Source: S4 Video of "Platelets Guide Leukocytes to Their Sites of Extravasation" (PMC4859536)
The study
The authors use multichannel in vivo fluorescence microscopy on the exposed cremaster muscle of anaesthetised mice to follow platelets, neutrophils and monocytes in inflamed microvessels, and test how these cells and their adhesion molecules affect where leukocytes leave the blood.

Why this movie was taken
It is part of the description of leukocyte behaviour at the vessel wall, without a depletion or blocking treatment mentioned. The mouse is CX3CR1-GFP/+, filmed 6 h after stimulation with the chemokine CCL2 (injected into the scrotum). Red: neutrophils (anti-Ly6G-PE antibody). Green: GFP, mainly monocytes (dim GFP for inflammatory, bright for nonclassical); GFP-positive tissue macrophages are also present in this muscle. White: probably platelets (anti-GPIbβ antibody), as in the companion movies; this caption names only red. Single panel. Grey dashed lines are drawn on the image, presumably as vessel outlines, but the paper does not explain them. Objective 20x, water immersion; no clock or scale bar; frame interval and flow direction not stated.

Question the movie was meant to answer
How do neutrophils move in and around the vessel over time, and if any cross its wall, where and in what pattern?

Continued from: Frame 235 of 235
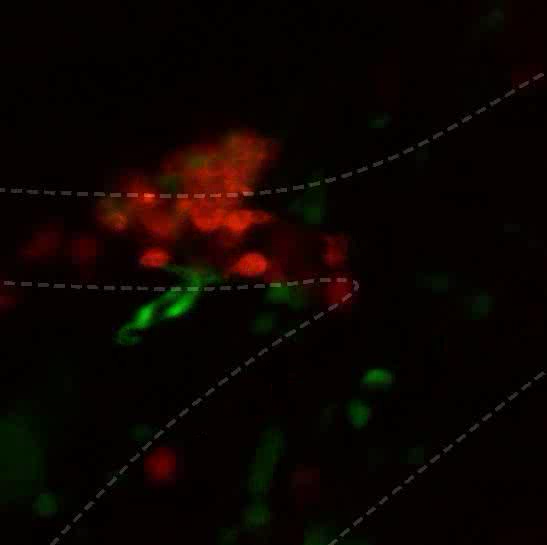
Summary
Inflamed venular endothelium captures neutrophils from the blood, holds some through adhesion molecules (integrins, from other work), and lets a few through its wall. At frame 1, Ly6G-positive cells already crowded one inner wall of the narrow branch, with none clearly outside, although GFP-positive cells were. Between about frames 10 and 20 the cluster moved across that wall, and by frame 37 a group lay outside against those GFP-positive cells, as expected of crossing at a shared site.

Growth outside then paused until about frame 100 and resumed slowly, in small steps. The Ly6G-positive area beyond the wall rose nearly threefold from frame 37 to the end, and more than twofold from frame 71. Blurring does not reproduce this gain, and it remains if the wall is redrawn more than half a cell diameter outward, about as far as the tissue shifted. Meanwhile the luminal pool beside it roughly doubled, mainly between frames 112 and 137, with a small core that stayed or crept while neighbours came and went, some leaving past the fork. In the wider vessel, neutrophils mostly passed. Probable platelets returned repeatedly to one luminal spot at the hotspot, without forming a thrombus.

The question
Partly. Neutrophils passed quickly through the wider vessel but arrested, crawled and detached in the narrow branch. Apparent crossing was concentrated at one short stretch of its wall, where several cells gathered rather than exiting at scattered points: a fast early shift, then slow additions at the same place. Frames 1, 15, 20 and 37 show the first phase best; frames 127, 166, 215 and 235 show the second. The round GFP-positive cell outside barely moved during the first phase, arguing against drift, while the elongated one slid about half a cell diameter along the wall. The second group never gave a convincing exit. In other cremaster venules, several neutrophils also use the same exit points in turn and linger before the basement membrane [PMC6456621].

No single cell was followed through the wall, depth is unresolved, and the drawn outline is not a wall stain.

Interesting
1. Probable platelets kept returning to a spot about one cell diameter inside the exit stretch: on the cluster at frame 7, for most of frames 49–68, and for most of frames 157–177. They were seen more often when focus was softer on the bright GFP-positive cell, so their disappearances may be changes of depth rather than detachment. This co-location fits platelets marking the exit site, but neutrophils could equally have recruited them. Confidence is good for the place, low for the cause. Test: deplete platelets or block P-selectin–PSGL-1 and map exits in three dimensions.

2. GFP-positive cells lay outside the hotspot before neutrophils reached them (frames 1–71). They could be macrophages or earlier-emigrated monocytes that attract neutrophils or loosen the wall. The order is fairly certain, causation is not. The bright GFP-positive cell on the opposite wall also sent a process toward the hotspot, beside which neutrophils paused (frames 113–235); whether it enters the lumen or holds them is unknown. Test: ablate these cells before recruitment, with junction and basement-membrane stains.

3. One round GFP-positive cell in the wider vessel crawled steadily from about frame 182, covering some four cell diameters before slowing beside a neighbour that never moved. These may be a patrolling and an arrested monocyte, although the fixed cell could lie outside the lumen. Confidence is moderate for crawling, low for identity. Test: a plasma tracer, intravascular monocyte labelling and LFA-1 blockade.

